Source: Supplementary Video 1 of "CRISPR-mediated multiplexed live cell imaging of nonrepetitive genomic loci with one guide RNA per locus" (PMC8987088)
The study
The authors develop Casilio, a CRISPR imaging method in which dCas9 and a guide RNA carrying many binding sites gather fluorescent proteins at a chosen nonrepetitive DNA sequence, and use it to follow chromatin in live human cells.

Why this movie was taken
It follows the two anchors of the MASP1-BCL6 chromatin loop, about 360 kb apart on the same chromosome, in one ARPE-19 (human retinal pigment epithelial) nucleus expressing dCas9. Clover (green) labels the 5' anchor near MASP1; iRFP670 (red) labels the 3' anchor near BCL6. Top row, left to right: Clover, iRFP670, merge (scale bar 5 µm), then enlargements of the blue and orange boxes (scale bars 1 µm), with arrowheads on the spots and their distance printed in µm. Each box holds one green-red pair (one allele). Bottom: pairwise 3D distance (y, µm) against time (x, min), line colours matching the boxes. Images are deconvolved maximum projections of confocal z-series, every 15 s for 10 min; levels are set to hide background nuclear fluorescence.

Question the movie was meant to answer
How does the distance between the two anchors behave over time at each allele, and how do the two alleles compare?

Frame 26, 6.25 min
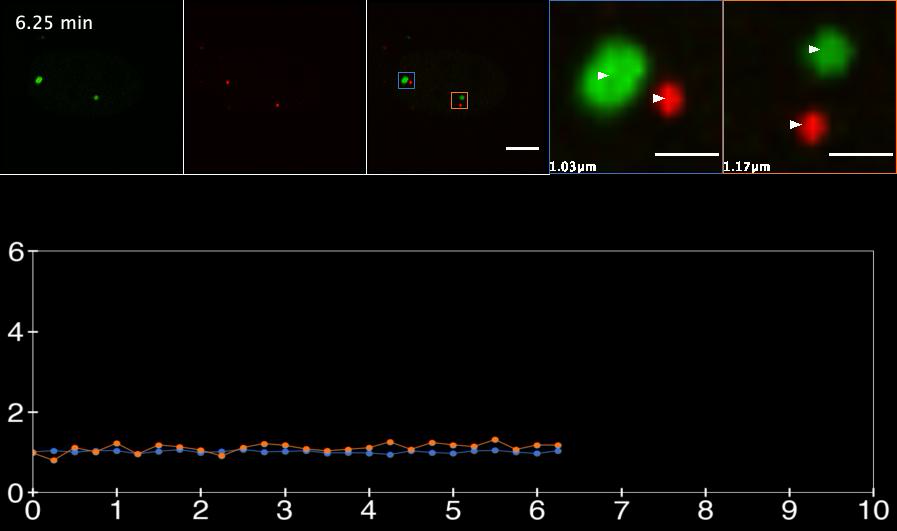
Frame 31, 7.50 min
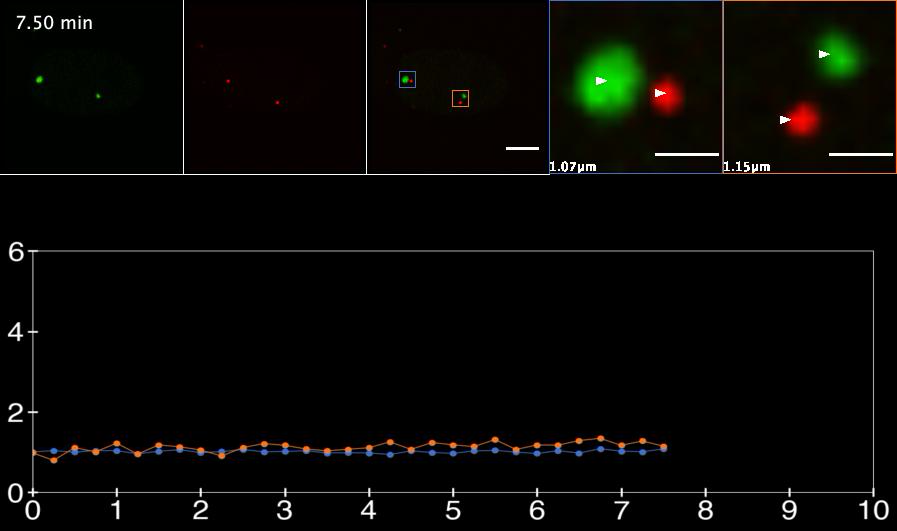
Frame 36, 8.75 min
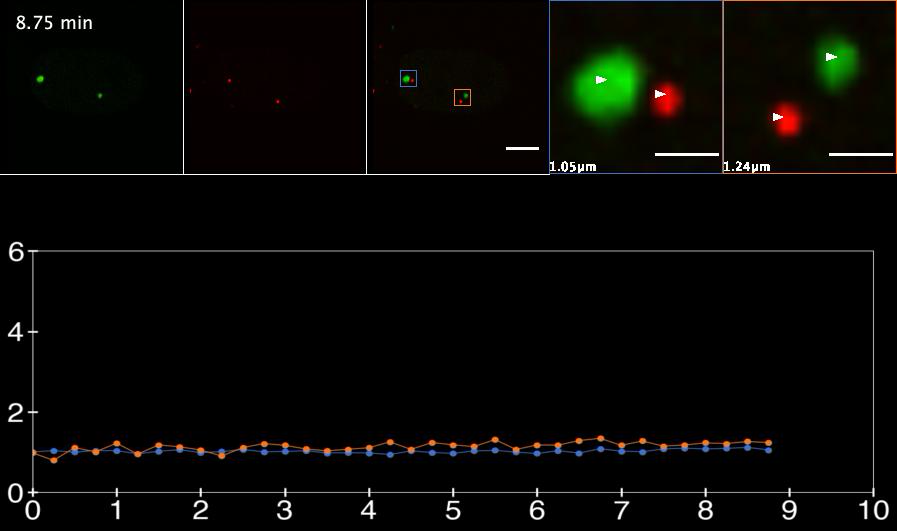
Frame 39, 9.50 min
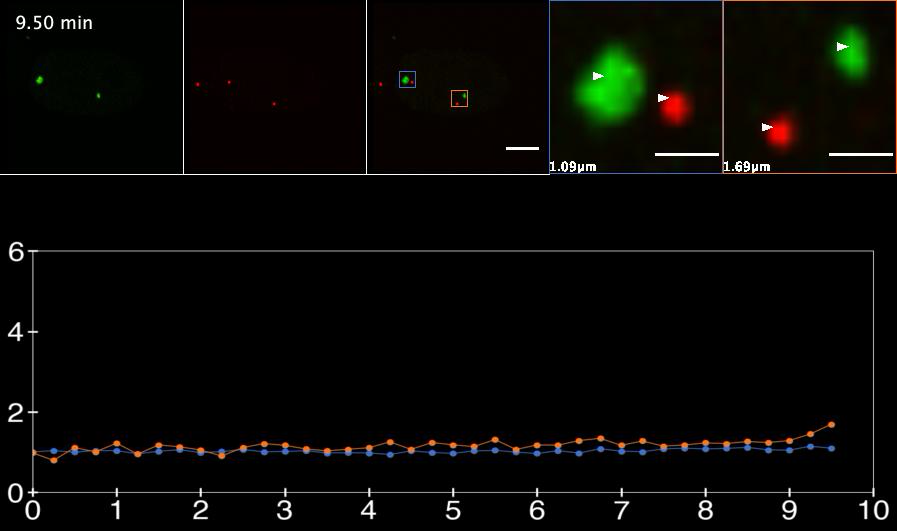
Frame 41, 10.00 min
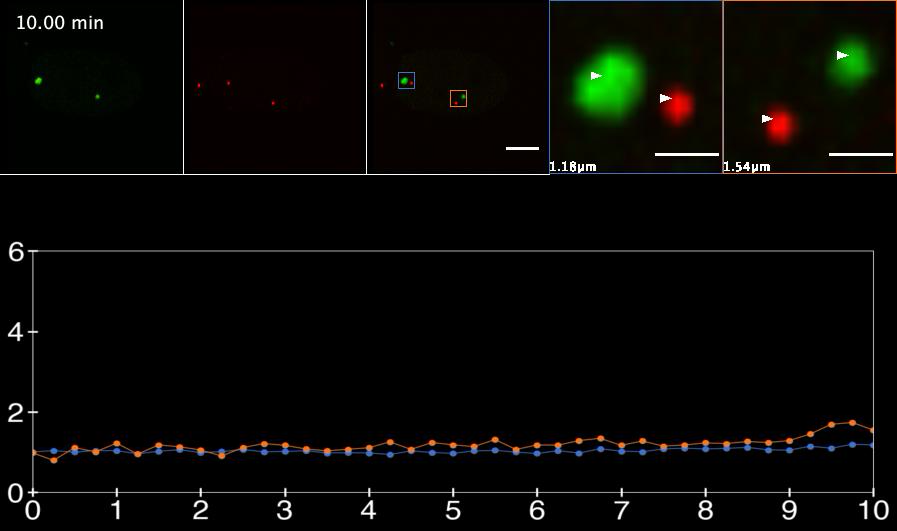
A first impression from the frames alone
Abrupt multi-step stretch of one allele, carried mainly by the 3' anchor, with only partial recoil. Seen: the printed distances run 1.24, 1.28, 1.45 and 1.69 µm, the plot peaks near 1.73 µm at 9.75 min, and the last frame reads 1.54 µm. The allele had not exceeded 1.34 µm before. Earlier steps of similar size usually reversed within one or two frames; these add up. Both foci stay discrete, and the pair lies almost flat in the image plane, so poor depth localization cannot explain the value. The notes' comparison with the other allele assigns most of the displacement to the 3' anchor. Established: cohesin loops compact such segments, and losing one lets the anchors separate; chromatin can also be pulled by transcription or by nuclear mechanics. Inference: this could be release of an internal cohesin loop, a local pull on the BCL6 side, or a rare polymer excursion. Partial recoil fits an elastic fibre but does not separate these causes.

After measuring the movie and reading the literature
One loop widens late; both ends move
In the last minute of the movie, one of two tagged chromatin loops really does widen by about half a micrometre, but both of its ends move about equally, the paper already plots this trace, and the cause cannot be told.

What cannot be tested comes first. Nothing in this movie reports cohesin, transcription or force, and it ends just after the event, so the cause and the persistence of the widening are unknown. The evidence is one event in one of two alleles of one nucleus.

The event itself is seen. The anchors near MASP1 and BCL6 stay about 0.8-1.3 µm apart for nine minutes, then separate to 1.45, 1.69 and 1.73 µm before reading 1.54 µm in the final frame. My own centroids give 1.42, 1.66, 1.64 and 1.49 µm, and the pair lies nearly in the image plane. The other allele widens slightly at the same time, and pair-vector steps follow nuclear motion to some degree, which hints at a small channel-timing error. Subtracting the other allele's change nevertheless leaves the excursion intact, and the distance between the two green spots is constant.

Two parts of the description fail. The 3' anchor does not carry most of the late movement: relative to the other allele, the green end moves 0.22 µm and the red end 0.24 µm. Only in the uncorrected image does red appear to move alone. Over all ten minutes red does contribute more, 0.45 against 0.30 µm. 'Partial recoil' is a single frame of ordinary size, and the rise follows slow widening already present.

How unusual is it? Measurements disagree. Against this allele's own quiet frames, every null model makes the rise uncommon, including a subdiffusive one (p = 0.002-0.008). Choosing the event after the fact weakens that: among 33 alleles like this one, at least one such rise would be expected in 6-22% of experiments, or 20-80% if the event frames are included in the fit. In Supplementary Fig. 1, read by eye, about 5 of the other 32 pairs range over more than this one, but four of these are mostly wide throughout; only one opened from about 1 µm, to about 3.4. The roughly 25 compact pairs show nothing comparable. In Videos 2-5, which show other loci in another cell line, 0 of 9 pairs has a sustained rise this large.

The paper plots this exact trace in Fig. 3c as part of its case for heterogeneity and asynchrony between alleles, without discussing the late step in the passages I read. Later tracking of loop anchors with many more trajectories attributes most distance fluctuation to stochastic chromatin motion.

My reading, an inference at about 60%, is a spontaneous large fluctuation. Cohesin release is possible at about 25%. Little here is new beyond showing that both ends move.

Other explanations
1. Cohesin loop release or a change of extrusion state (about 25%). For: the rise is unlikely under the allele's own quiet-period motion; RAD21 loss widens another loop in this paper; TAD anchors in other human cells change state over minutes. Against: nothing here reports cohesin, and about 1.0 µm beforehand is not evidence of a closed loop. Not excluded.
2. Local pull on the BCL6 side, by transcription or nuclear mechanics (about 5%). For: red moves alone in the uncorrected image, and contributes 0.45 of 0.75 µm over the whole movie. Against: relative to the other allele the late split is 0.22/0.24 µm; no transcription readout.
3. Tracking, registration or channel-timing artefact (about 7%). For: blue also rises from 1.05 to 1.19 µm (r = 0.74 over the last eight frames), and pair-vector steps correlate with nuclear motion. Against: subtracting the blue change leaves the excursion, and centroids match the printed values.
4. Nuclear deformation or rotation (about 3%). Against: rigid rotation cannot lengthen a nearly in-plane pair this much, and the inter-allele green distance is constant.

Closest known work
Nearest: PMC8987088 (opened; the source). Same trace plotted in Fig. 3c, with wider-ranging pairs in Supplementary Fig. 1. Left over: only the apportioning of the late movement between the two ends and the comparison with null models, neither of which establishes new biology.
PMC12695666 (passages opened): TAD anchors tracked in live human cells every 30 s for 2 h with and without RAD21; proximity about once per hour for 6-19 min; distance fluctuations arise mainly from stochastic chromatin motion. Same kind of measurement with far more data; different loci and label.
PMC9729113 (passages opened): mouse ES cells, 150 kb reporters, occasional excursions to larger distances, more variability without RAD21 or CTCF sites. Same kind, different scale and locus.
PMC11109969 (passages opened): pairwise tracking including 423 kb MSI2; different label and locus.
PMC9069445: not in the open collection, not read.

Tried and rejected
Depth error (2D and printed distances agree). Spot splitting (foci stay discrete). Common shift between channels (blue-vector subtraction). Nuclear stretch (constant inter-allele green distance). A mainly 3' late displacement (depends on the image frame). My first wording, that the event is simply ordinary: narrowed, because the added subdiffusive null still makes it uncommon for this allele and only 1 of 32 other pairs opened from about 1 µm. Plot digitisation of other movies recovered the main-movie rise as positive control; it has gaps where lines overlap. Searches for this locus and for stretch/recoil found no closer case.

